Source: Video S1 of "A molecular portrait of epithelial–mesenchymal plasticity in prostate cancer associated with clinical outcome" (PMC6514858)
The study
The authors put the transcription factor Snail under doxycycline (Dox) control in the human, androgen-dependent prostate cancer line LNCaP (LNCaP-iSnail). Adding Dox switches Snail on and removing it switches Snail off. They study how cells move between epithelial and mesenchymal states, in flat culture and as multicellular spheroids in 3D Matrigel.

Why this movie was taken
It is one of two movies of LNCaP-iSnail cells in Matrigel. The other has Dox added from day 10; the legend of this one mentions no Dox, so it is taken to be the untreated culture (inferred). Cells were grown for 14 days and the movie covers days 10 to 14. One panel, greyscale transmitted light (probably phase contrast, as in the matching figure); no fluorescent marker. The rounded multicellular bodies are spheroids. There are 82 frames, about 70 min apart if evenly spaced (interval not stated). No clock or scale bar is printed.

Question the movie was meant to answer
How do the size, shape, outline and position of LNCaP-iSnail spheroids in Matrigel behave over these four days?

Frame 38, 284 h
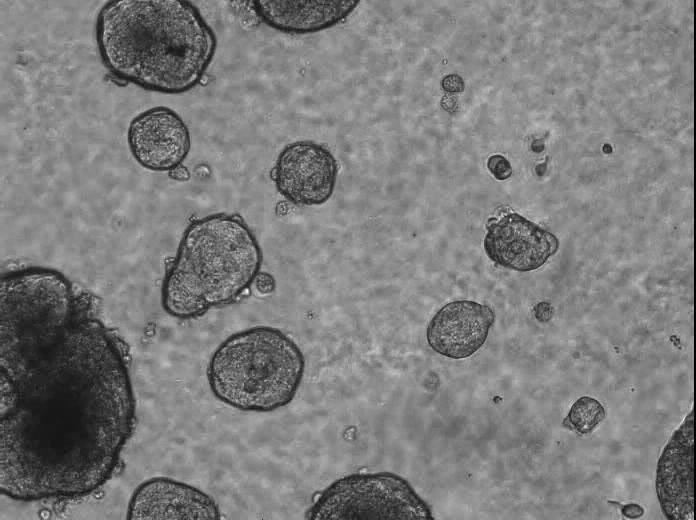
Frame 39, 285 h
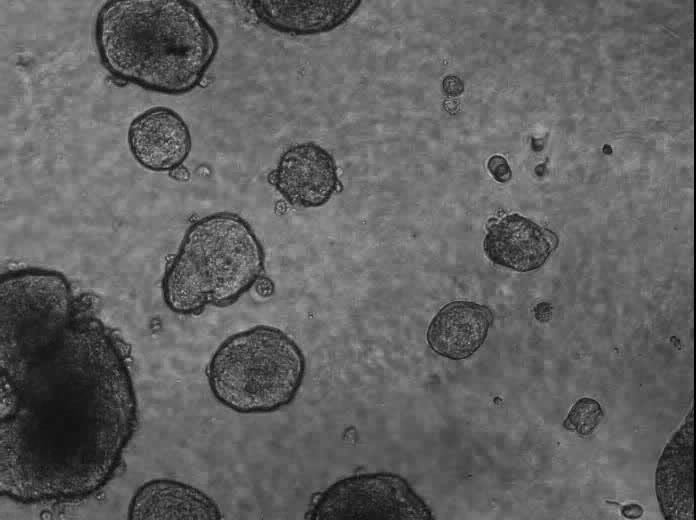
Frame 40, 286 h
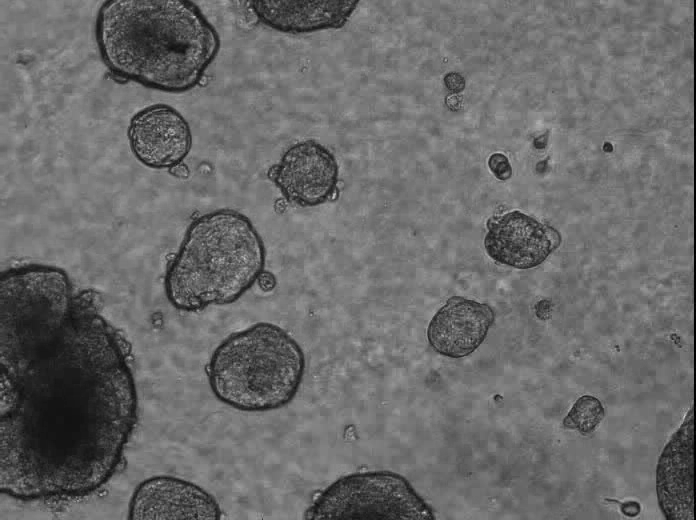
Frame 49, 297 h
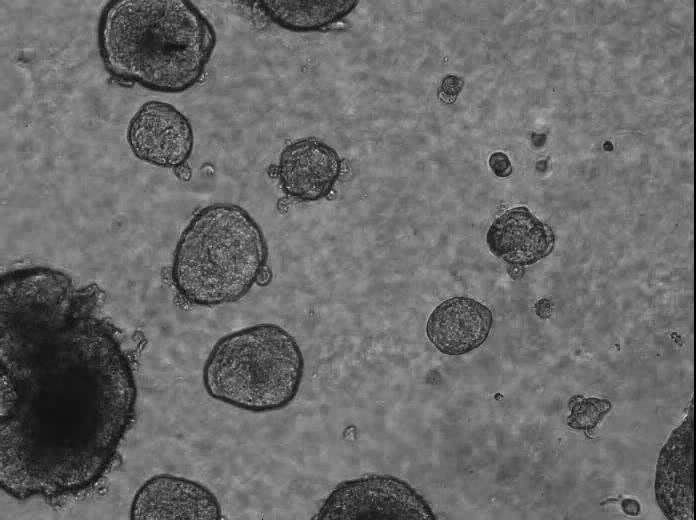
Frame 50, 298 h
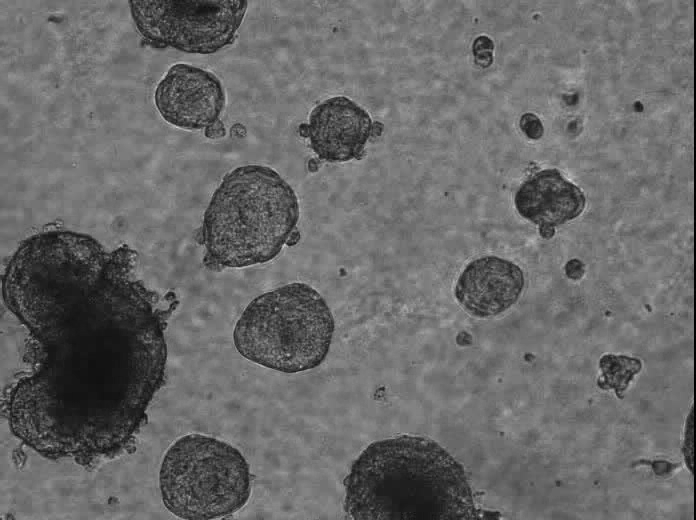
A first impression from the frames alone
Fusion becomes an oval, then stops rounding. Seen: two spheroids share one outline by 284 h and form an egg-shaped body by 297 h, but the body is still about 1.25 times longer than wide at 336 h. The neck also does not change like a simple drop: it looks like a smooth column at 272 h, while at 276-280 h the smaller body reads as a distinct ball with a sharp notch. Established: tension alone should drive a fluid aggregate toward a sphere. Inference: cells may jam, the gel or new basement membrane may resist, or early contraction may pull the bodies together before cells can exchange places.

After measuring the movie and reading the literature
Two merged tumour balls stay slightly egg-shaped
In the one merger seen in this movie, two small balls of prostate cancer cells growing in a gel join into one within about a day, and the merged body then stays about a quarter longer than wide in the image for its last day, while its outline shrinks and it darkens, so it has not simply frozen.

What cannot be tested comes first. There is one fusion event, in one brightfield plane, with no depth, no cell labels and no perturbation. So the cause of the final shape (jamming, gel, basement membrane, contraction) is open, and two measurements went against parts of the claim.

In this culture, taken to be untreated, a smaller spheroid extends a blunt tip to a larger neighbour, touches it at about frames 24-25, and they share one outline about 17 h later. The first reader was right that the product stays egg-shaped. Its in-plane aspect ratio falls from 1.37 to about 1.2 by frames 49-51, then sits at 1.24-1.31 from frame 63. The slope over the last 21 h is zero within 0.001 per h. Continued rounding at the early rate predicts 1.04-1.11; 1.28 is seen. The long axis stays near the fusion line, and the plateau lies after the stage, focus and brightness jumps.

Against the claim: the neck widens steadily from 0.50 to 0.99 over frames 24-32, with no measured re-narrowing; the later ball-and-notch look is by eye only. And 'stops' is too strong. The outline shrinks 12% while 5 of 5 unfused neighbours change by -4.5 to +6%, and the body's core darkens more than in any neighbour, though two of those darken as well. Thickening would explain both; so would compaction or core death. The brief near-round stage at frames 53-55 is mostly a clump of cells absorbed on the flank. The elongation is modest too: the smaller partner was already 1.26 before fusing, and one unfused neighbour reaches 1.26.

The Dox movie does not repeat the plateau. Its one cluster keeps visible lobes, yet the neck of its upper pair also closes, 0.42 to 0.97 over about 24 frames, with invading cells inside the mask. One pair per condition cannot show that Snail alters merging.

The source paper uses the movies for invasion only (Figs 1, 3, 7 viewed; the Fig. S2 image could not be opened). Coalescence of tumour aggregates in Matrigel is described in PMC4366230, non-round products in PMC5338862, departures from drop-like fusion in PMC7387529, and depth changes hidden from below in prostate pairs in PMC11820107.

Verdict: real, single, incompletely rounded fusion; a new case of a known kind, of low interest.

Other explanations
Likelihoods overlap; they are not exclusive.
1) Jammed, solid-like tissue: about 15%. For: AR slope indistinguishable from zero for 21 h, well above the extrapolated 1.04-1.11. Against: area and density still change. Test needed: nuclear tracking or two colours; cannot be run on brightfield.
2) Gel or new basement membrane resists: about 25%. For: Matrigel culture; membrane coat blocks coalescence in ovarian spheroids (PMC8358442). Against: fusion went ahead. Test needed: matrix marker or digestion; cannot be run.
3) Elongation supplied by the absorbed clump, the lower-left surface cells or growth: about 15%. For: AR changes at frames 53-60 coincide with absorption. Against: leaving out that sector keeps 1.24-1.30.
4) Projection, tilt or focus: about 10%. For: no depth data; jumps at 27, 39 and 50. Against: plateau in a stable stretch.
5) Early contractile pull: cannot tell. A tapering tip joins the bodies at frames 24-27, like the contracting cables of PMC4366230; no force or cell identity here.
6) Nothing special: AR 1.27 is within what unfused spheroids show (smaller partner 1.16-1.32): about 20%. Against: axis stays along the fusion line.

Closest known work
Nearest, PMC4366230 (passages opened): tumour aggregates in 3D Matrigel touch through probe cells, form contracting cables and coalesce, followed in 4D over weeks. Same: spontaneous late coalescence in Matrigel, small into large. Differs: other cells; no post-fusion aspect ratio in passages read.
PMC5338862 (opened): melanoma aggregates coalesce; one field forms a 'long, flat fenestrated aggregate', so non-round products are on record.
PMC11820107 (opened): DU 145 prostate spheroid pairs, bottom and side view; doublet length falls 22.5% in 48 h, contact angle 171 deg after 100 h; bottom view alone makes the side profile hard to predict. Agarose wells, not Matrigel.
PMC7387529 (opened): fusion departs from the liquid-drop model; ECM proposed.
PMC8358442 (opened): basement membrane coat blocks coalescence.
PMC6514079 (opened): gut organoids fuse in Matrigel; ROCK inhibitor prevents it.
PMC8097322 (opened): airway organoid pairs in Matrigel fuse into randomly shaped cysts.
PMC10189430 (opened): gel stress relaxation controls spheroid fusion.
Recalled, not opened: 'arrested coalescence' theory of cell aggregates; searches did not return it.
Left as new: only the measured shape course of one LNCaP-iSnail pair.

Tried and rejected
Texture mask alone: included attached cells and bridged to the huge mass, so outlines were redone. Clean outline at frame 36 cuts off the small lobe; not used. Re-elongation from 1.11 to 1.3 as a real reversal: largely the absorbed clump. Neck reversal: no support. Snail stops merging: weakened by the neck measurement in the Dox movie. Dark-pixel count as focus test: uninformative. Aspect ratio in Video S2: not measured, because invading strands and the frame edge spoil the outline. Tests that cannot be run here: depth, cell tracking, matrix digestion, myosin inhibition.

